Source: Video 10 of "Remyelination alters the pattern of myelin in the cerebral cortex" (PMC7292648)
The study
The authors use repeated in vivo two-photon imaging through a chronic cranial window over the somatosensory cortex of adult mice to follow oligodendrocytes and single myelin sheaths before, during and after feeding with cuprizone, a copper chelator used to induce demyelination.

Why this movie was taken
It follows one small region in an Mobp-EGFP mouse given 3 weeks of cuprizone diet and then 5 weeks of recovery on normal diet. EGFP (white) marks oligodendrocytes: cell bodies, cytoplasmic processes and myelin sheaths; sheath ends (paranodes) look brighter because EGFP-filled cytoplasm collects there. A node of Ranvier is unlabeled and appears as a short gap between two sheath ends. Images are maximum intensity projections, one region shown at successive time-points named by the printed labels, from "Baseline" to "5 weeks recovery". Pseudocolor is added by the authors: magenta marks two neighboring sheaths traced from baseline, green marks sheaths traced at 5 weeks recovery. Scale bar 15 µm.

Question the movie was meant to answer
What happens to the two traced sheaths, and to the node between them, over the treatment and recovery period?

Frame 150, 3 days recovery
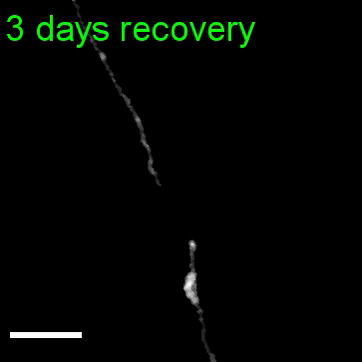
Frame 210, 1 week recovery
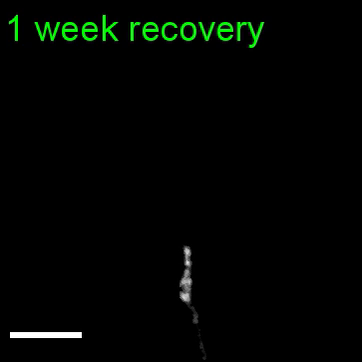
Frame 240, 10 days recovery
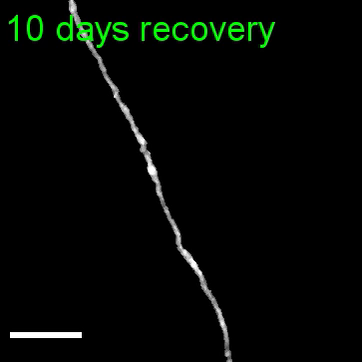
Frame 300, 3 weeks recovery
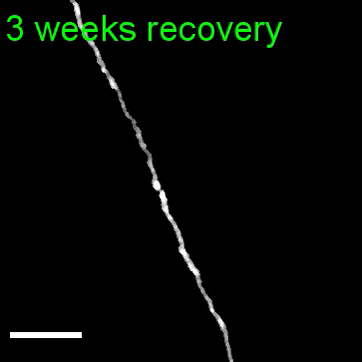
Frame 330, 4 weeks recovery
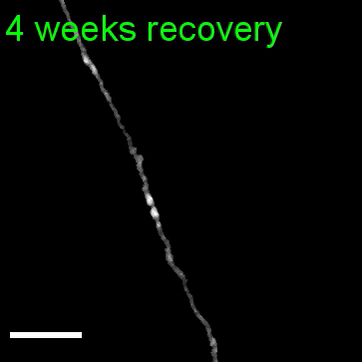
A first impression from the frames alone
A gapless, thickened junction precedes the new node. Seen: at 10 days the new myelin is continuous, with two swellings but no gap. At 2 weeks there is a thick bright stretch about 10–12 µm long whose far end lies closer to the lower bend. At 3 weeks two compact paranodes flank a narrow gap. Inference: two growing sheath ends may overlap, one over the other or side by side, before one or both withdraw and cytoplasm condenses into paranodes. A node would then be settled by competition after wrapping, not by both ends stopping at a preset site. Projection, saturation or abundant new cytoplasm could hide a real gap.

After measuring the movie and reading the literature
New myelin node appears late, overlap unproven
When two replacement myelin sheaths re-covered one mouse nerve fibre, the small gap between them could not be seen at 10 days or 2 weeks and appeared at 3 weeks, but the images are too bright, flattened and blurred to show whether the sheath ends first overlapped or simply met with a gap too small to see.

When a demyelinated axon is re-covered, neighbouring sheaths must stop short of each other to leave a node. The first reader saw continuous myelin at 10 days, a thick stretch at 2 weeks and a node at 3 weeks, and proposed that the ends overlap and then withdraw. The tests that could decide this (unclipped 3D stacks, two colours, electron microscopy) cannot be run here, and everything below concerns 1 junction on 1 axon.

What is seen: a profile along the axon finds the old node at 4 of 4 time-points (notch 0.03-0.21), no node at 2 of 2 early recovery points, and a node at 3 of 3 later ones (0.37, 0.30, 0.24). At 3 weeks two bulbs sit 2.6 µm apart. The thickening is weaker than described. At 2 weeks about 10 µm is clipped bright, but width is 1.14 times the median and signal 1.4 times. The bulge at the bend is stronger, and the region still measures 1.56-1.73 times at 3 weeks with the node visible. Alignment between sessions is good only to several micrometres, so movement is not established.

What is untested is the cause. The new node never becomes dark: its minimum is 0.8-1.1 times ordinary sheath brightness. Raised to early brightness and clipped, the 4- and 5-week nodes sink among ordinary beads in 4 of 4 simulations, and with 0.3 µm of blur the node is lost from the two deepest notches in 8 of 8. Against this, the 3-week node survives gain and clipping in 2 of 2, the baseline node is clear despite more clipping, and the two-fold signal step below the 2-week stretch fits overlap. A narrower or tilted early node, or true contact, has to be assumed. An oligodendrocyte process joining about 11 µm above the node, with crossing fibres, may add to the bright stretch.

None of 4 other movies offers a second test. The source shows this axon at three times and does not comment on a gapless stage. Its Fig 3-supplement 1A follows a comparable meeting in which a gap is visible from the first contact image and paranodes then become compact. This speaks against overlap, and equally against a hidden early gap being general. Known double sheaths occur when adhesion molecules are lost; projections of neighbouring early sheaths converge at prospective nodes in development.

My reading, at about 60%, is that two sheaths met and their node became detectable late. Overlap followed by withdrawal remains possible but unshown. The original unclipped stacks at 10 days and 2 weeks could settle much of this.

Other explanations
1. Transient overlap of two growing ends, then withdrawal (first reader). About 14%. For: no visible gap at 2 of 2 early time-points; a bright stretch of about 10 µm that ends abruptly; a two-fold signal step just below it. Against: width only 1.14x; stronger bulge at the bend; equal or larger excess when the node is visible; clipping prevents a summation test. Neither overlap nor withdrawal is seen.

2. Process attachment and crossing fibre add to the bright stretch. About 25% as a contributor, not exclusive of the others. For: at 5 weeks a Y-shaped process joins the sheath about 11 µm above the node and fibres cross above it; small spurs are seen by eye near y=150-160 at 2, 4 and 5 weeks. Against: the brightest bulb (y=182-196) lies below the spur.

3. One sheath spanned the site first, then retracted or was joined by a second. About 18%. For: no identifiable ends at 10 days; retraction is common in new cells. Against: needs a further sheath or displacement between 2 and 3 weeks, not seen.

4. Tracing or mask filled a real gap. About 5%. For: the authors isolated the traces. Against: the same presentation kept the baseline and 1-week gaps black.

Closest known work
Nearest: PMC7292648 (source, opened), Fig 3-supplement 1A. Same: a new sheath end grows, meets a neighbour and later flanks a node with compact paranodes. Differs: a gap is visible from the first image of the meeting. Left as new: only a delay before a gap becomes visible, at 1 junction.

PMC6805957 (opened, passages): about two-fold brighter, focally thicker double sheaths and overgrown nodes after loss of adhesion molecules; also describes nodes forming as heminodes meet and fuse. Same: what overlap would look like. Differs: mutants, not transient, not adult repair.

PMC13676743 (opened, passages): P14 rat cortex, volume electron microscopy; neighbouring early sheaths send transient intra-axonal projections that converge at the prospective node. Differs: development, fixed tissue, intra-axonal projections rather than stacked sheaths.

PMC7525521 (opened, passages): single-oligodendrocyte ablation, continuous myelin restored; no node overlap in passages seen.

PMC8346564 (opened, passages): cortical myelin patterns and replacement; no node overlap in passages seen.

PMC5387178 and PMC10198724 (abstract openings only): process convergence during node assembly; repeated ensheathment before stabilisation.

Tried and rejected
- Notch depth alone as proof of a node: rejected, since ordinary beading gives 0.2-0.5 in dim images, and at 5 weeks one bead is deeper than the node.
- Gain and clipping alone as the cause: not sufficient, since the 3-week node survives (2 of 2) and baseline is clear though more clipped.
- Sheath width as evidence of two layers: excess about 14%, larger at the bend.
- Node registration by bend angles: r 0.4-0.7, several µm of drift; movement not claimed.
- Averaging frames: no gain, since each time-point is one repeated still.
- Videos 6-9 as replicates: no suitable node and time-points.

